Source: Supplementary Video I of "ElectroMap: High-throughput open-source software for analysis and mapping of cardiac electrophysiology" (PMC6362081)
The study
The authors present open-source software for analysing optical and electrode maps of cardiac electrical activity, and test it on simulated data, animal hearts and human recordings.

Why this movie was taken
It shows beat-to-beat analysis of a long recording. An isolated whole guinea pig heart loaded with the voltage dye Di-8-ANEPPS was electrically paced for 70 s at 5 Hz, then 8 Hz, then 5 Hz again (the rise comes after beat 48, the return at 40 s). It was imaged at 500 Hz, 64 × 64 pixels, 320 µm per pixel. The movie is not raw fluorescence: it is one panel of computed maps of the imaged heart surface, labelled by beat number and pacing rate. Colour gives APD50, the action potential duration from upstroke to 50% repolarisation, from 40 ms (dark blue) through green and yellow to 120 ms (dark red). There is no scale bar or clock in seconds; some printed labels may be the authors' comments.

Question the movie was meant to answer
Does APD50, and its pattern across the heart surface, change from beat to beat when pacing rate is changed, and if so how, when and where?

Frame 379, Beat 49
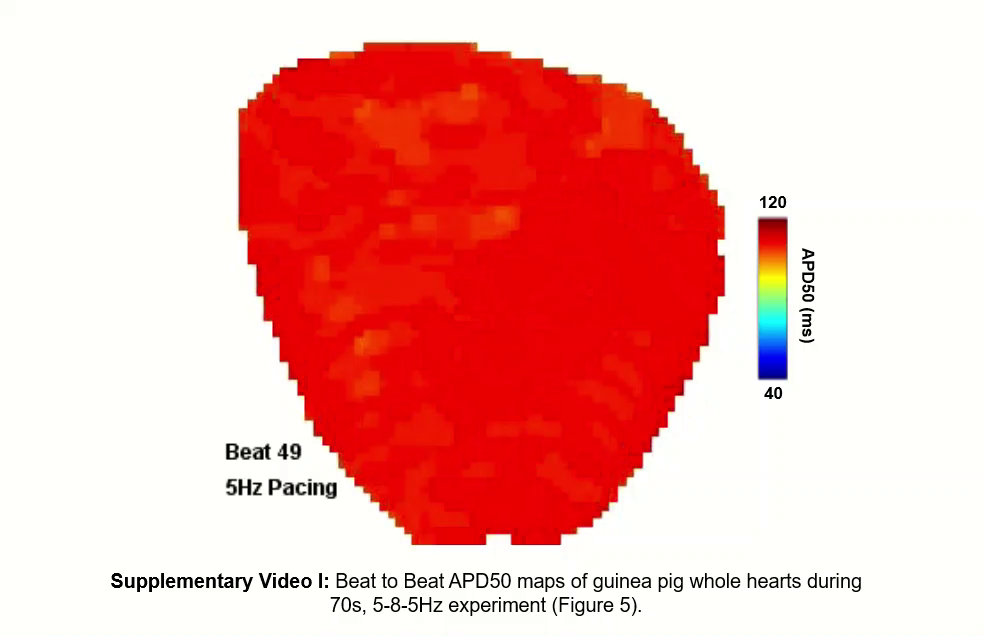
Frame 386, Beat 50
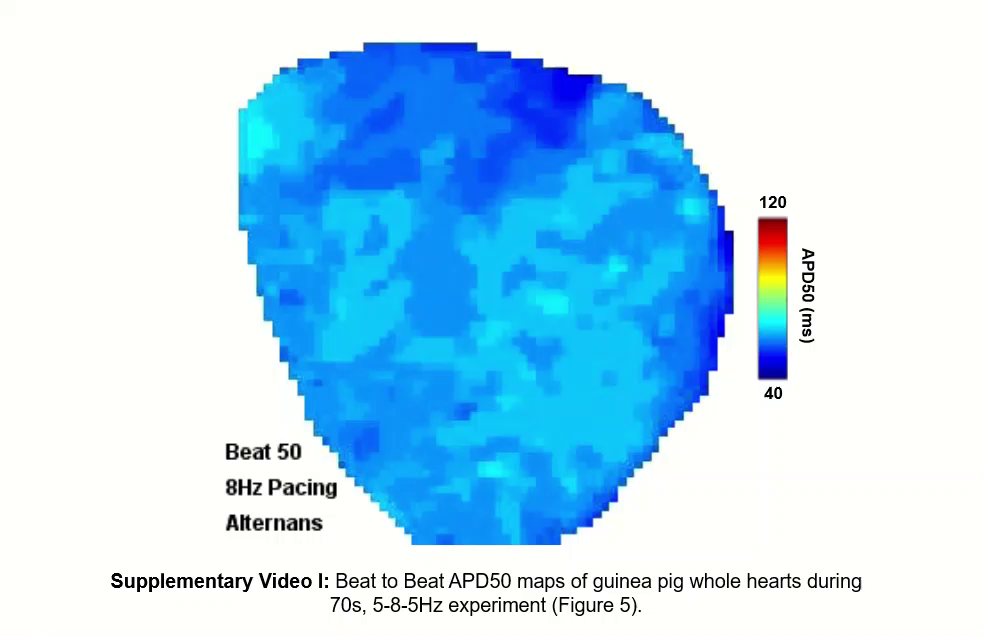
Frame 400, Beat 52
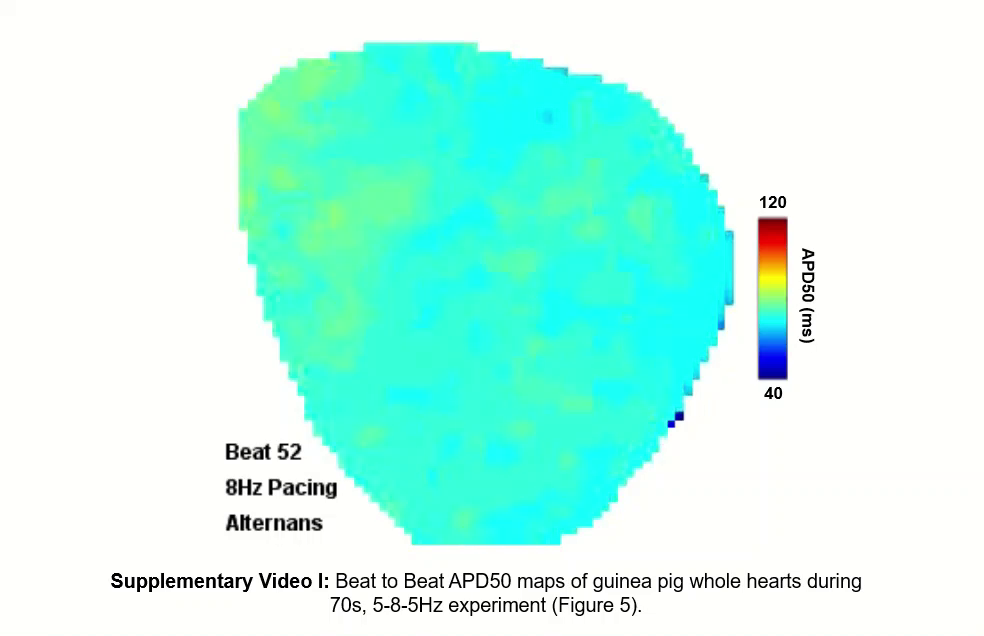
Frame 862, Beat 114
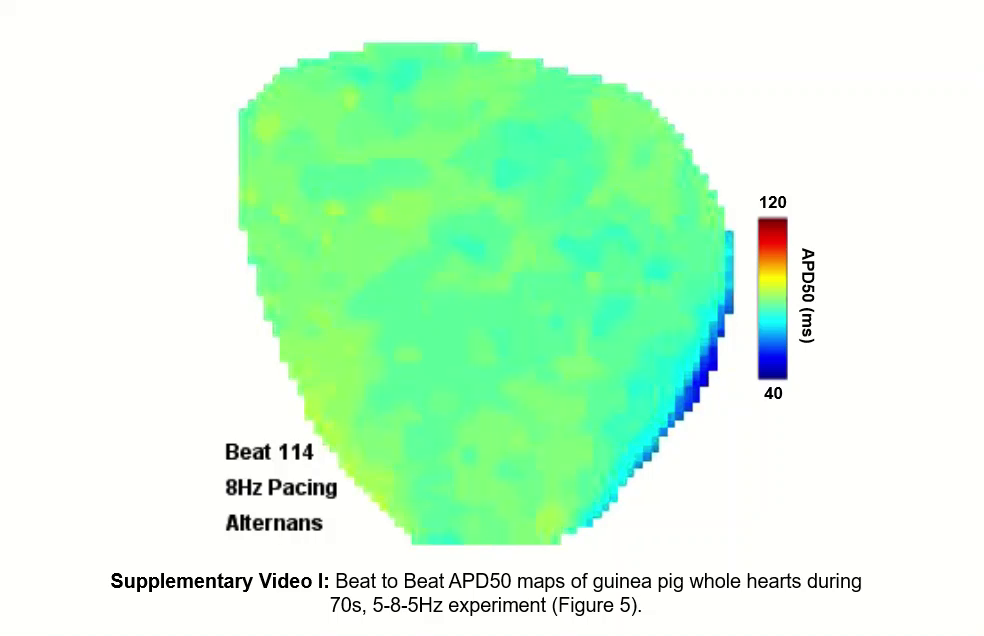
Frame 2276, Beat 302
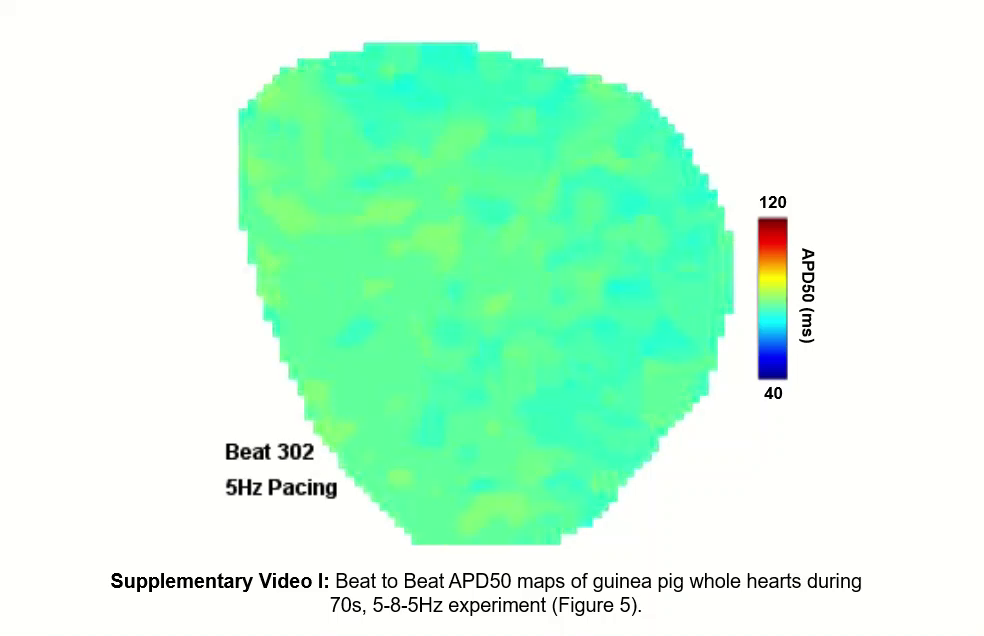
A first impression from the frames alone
Alternans outlives the damping that its own first beats predict. From the notes' averages, beats 49-52 run about 111, 62, 95 and 74 ms. Each swing is therefore about 0.7 of the one before. Plotting each APD50 against the preceding interval (125 ms minus the previous APD50, my calculation) gives about (14, 62), (30, 74), (51, 90) and (63, 95) ms. That is one smooth curve with a slope near 0.7-0.8 at short intervals, flattening later. A simple restitution map with this slope should shrink a 22 ms swing to under 1 ms in ten beats. The maps instead still alternate by about 5 ms then, and by 2-4 ms for about 30 s, with parity never slipping. Established: alternans can arise from calcium cycling without a steep APD restitution curve. Inference: the large early transient and the small persistent alternans are two different processes, the second possibly calcium driven or a measurement effect.

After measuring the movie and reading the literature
Heart's alternating beats settle but never vanish
In one guinea pig heart abruptly paced faster, beats alternated strongly between long and short, settled within about ten beats to a small alternation that kept its rhythm for all of the fast pacing, and lost it when pacing slowed; one duration-versus-rest curve with slope about one is enough to imitate this, but the movie cannot tell one cause from two.

What this movie cannot give comes first: it has no calcium signal, no APD90, no perturbing beat and only one heart, so the cause of the persistent alternation is untested.

The heart was stepped from 5 to 8 Hz pacing. I converted the coloured maps back to milliseconds for all 460 beats. The first reader's description is right. Core APD50 runs 108, 61, 95, 72, 90, 77 ms over beats 49-54, and each swing is 0.7-0.85 of the one before. Shrinking then nearly stops: alternans amplitude is 4.3 ms at beats 60-69 and 2.2 ms at beats 250-299. In 251 of 251 successive differences the odd beat is longer. The same measure averages zero at 5 Hz before and after.

This is unlikely to be a display or sampling effect. Cycles of 62.5 camera frames could alternate the sampling phase by 1 ms, but the alternation is 2-4 ms, has one sign over at least 99.7% of the core, and forms a reproducible pattern strongest toward the apex and right of the image.

The reader's argument for two processes does not hold as stated. A single exponential or exponential restitution curve does damp to nothing. But the damping ratio climbs from 0.7 to about 1 by beat 61. Started from beat 49 only, a flexible one-variable curve with slow drift gives both decay and plateau with 0.3 ms error, provided its slope is about 1 around the operating point; 3 of 3 caps below 1 fail and 4 of 4 at or above 1 work. The authors' curve from other hearts looks steeper than 1 at short diastolic intervals; published slopes of 0.67-0.95 fall as APD shortens, matching the fading in direction. Raw early and late patterns agree.

Other measurements go against one process. A restitution curve plus separate drive fits slightly better with fewer parameters. The early map without the plateau barely resembles the plateau (r=0.18), a chance long beat was not followed by a short one, and fluctuations lack the expected negative correlation. Noise may explain the last two. I put one process at 50% and two at 40%. Incomplete repolarisation also makes the first values uncertain (Fig. 5c).

Fig. 5b already plots the transient and the narrowing two-branch band, and the movies label it alternans. Video II repeats the same transition. What is left is a quantified single case of near-threshold alternans with its mechanism open.

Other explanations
1. Two processes: restitution transient plus a separate alternation, possibly calcium driven (about 40%). FOR: fast exponential plus slow plateau is the better amplitude description (rms 0.365 against 0.442 cubic; AIC -495 against -402); restitution with separate drive 0.299; weak plateau-subtracted map correlation and absent restitution-like fluctuations. In guinea pig heart SERCA block promotes alternans and the authors favour Ca handling over restitution slope (PMC5787134). AGAINST: shared raw pattern; damping and plateau covary across 5 of 5 quintiles; not required by the data; no Ca signal.
2. Sampling artefact (about 3%). 8 Hz at 500 Hz is 62.5 samples per beat, so frame phase could alternate by 1 ms. AGAINST: 2-4 ms, one sign in at least 99.7% of core pixels, no isochrone bands seen in the maps, constant parity; repolarisation time is linearly interpolated in the software. The true frame times were not available to test.
3. Measurement effect of incomplete repolarisation as sole cause (about 7%). FOR: take-off is far above baseline in the first fast beats (Fig. 5c); the last 5 Hz beat reads 108 ms against 102 although its preceding interval looks normal, so APD50 may be biased by the next beat. AGAINST: at beats 300-301 both troughs reach baseline, yet alternans persists.

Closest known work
Nearest: PMC6362081 (source, opened): the same recording, with transient and persistent branches plotted. Left as new: only the quantified damping, the spatial comparison and the fit comparison, from one heart.
PMC5437364 (opened): guinea pig heart; dynamic slope 0.95 against 0.67 for 200 and 170 ms base; MAP APD90, not a step transient.
PMC5787134 (opened): guinea pig voltage and calcium mapping; argues Ca handling dominates; does not, in passages read, separate a transient from a plateau.
PMC4637012 (opened): smooth versus border-collision bifurcation to alternans in whole rabbit heart; a different protocol.
PMC3390356 (opened): guinea pig heart, transient then steady alternans, under oscillating cycle length.
PMC8371021 (opened): canine papillary muscle; restitution-independent APD alternans.
PMC8539281 (not opened): voltage and calcium synergy in a model.
From memory only, a lead: Saitoh and Surawicz on alternans after abrupt cycle shortening and two mechanisms; searches 22, 23, 27 and 38 did not retrieve it.

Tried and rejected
Single exponential decay of alternans: rejected (rms 0.95). Exponential restitution curve with drift: loses the plateau (0.01 ms at beat 290 against 2.18 observed). First sigmoid fit: poor (beats 50-65 rms 2.87), a poor optimum or form. Slopes capped at 0.8, 0.9, 0.95: fail. Fluctuation autocorrelation and the beat-169 outlier as tests of local slope: both came out against steep restitution, but frame noise makes them inconclusive. Counting beats by label pixels alone gave 471; codec refresh frames explained the excess, fixed by a 7.5-frame period. Not run: true DI or APD90 (not in the movie), per-pixel map fits (quintiles used only for the amplitude model), fitting early beats and predicting late ones.

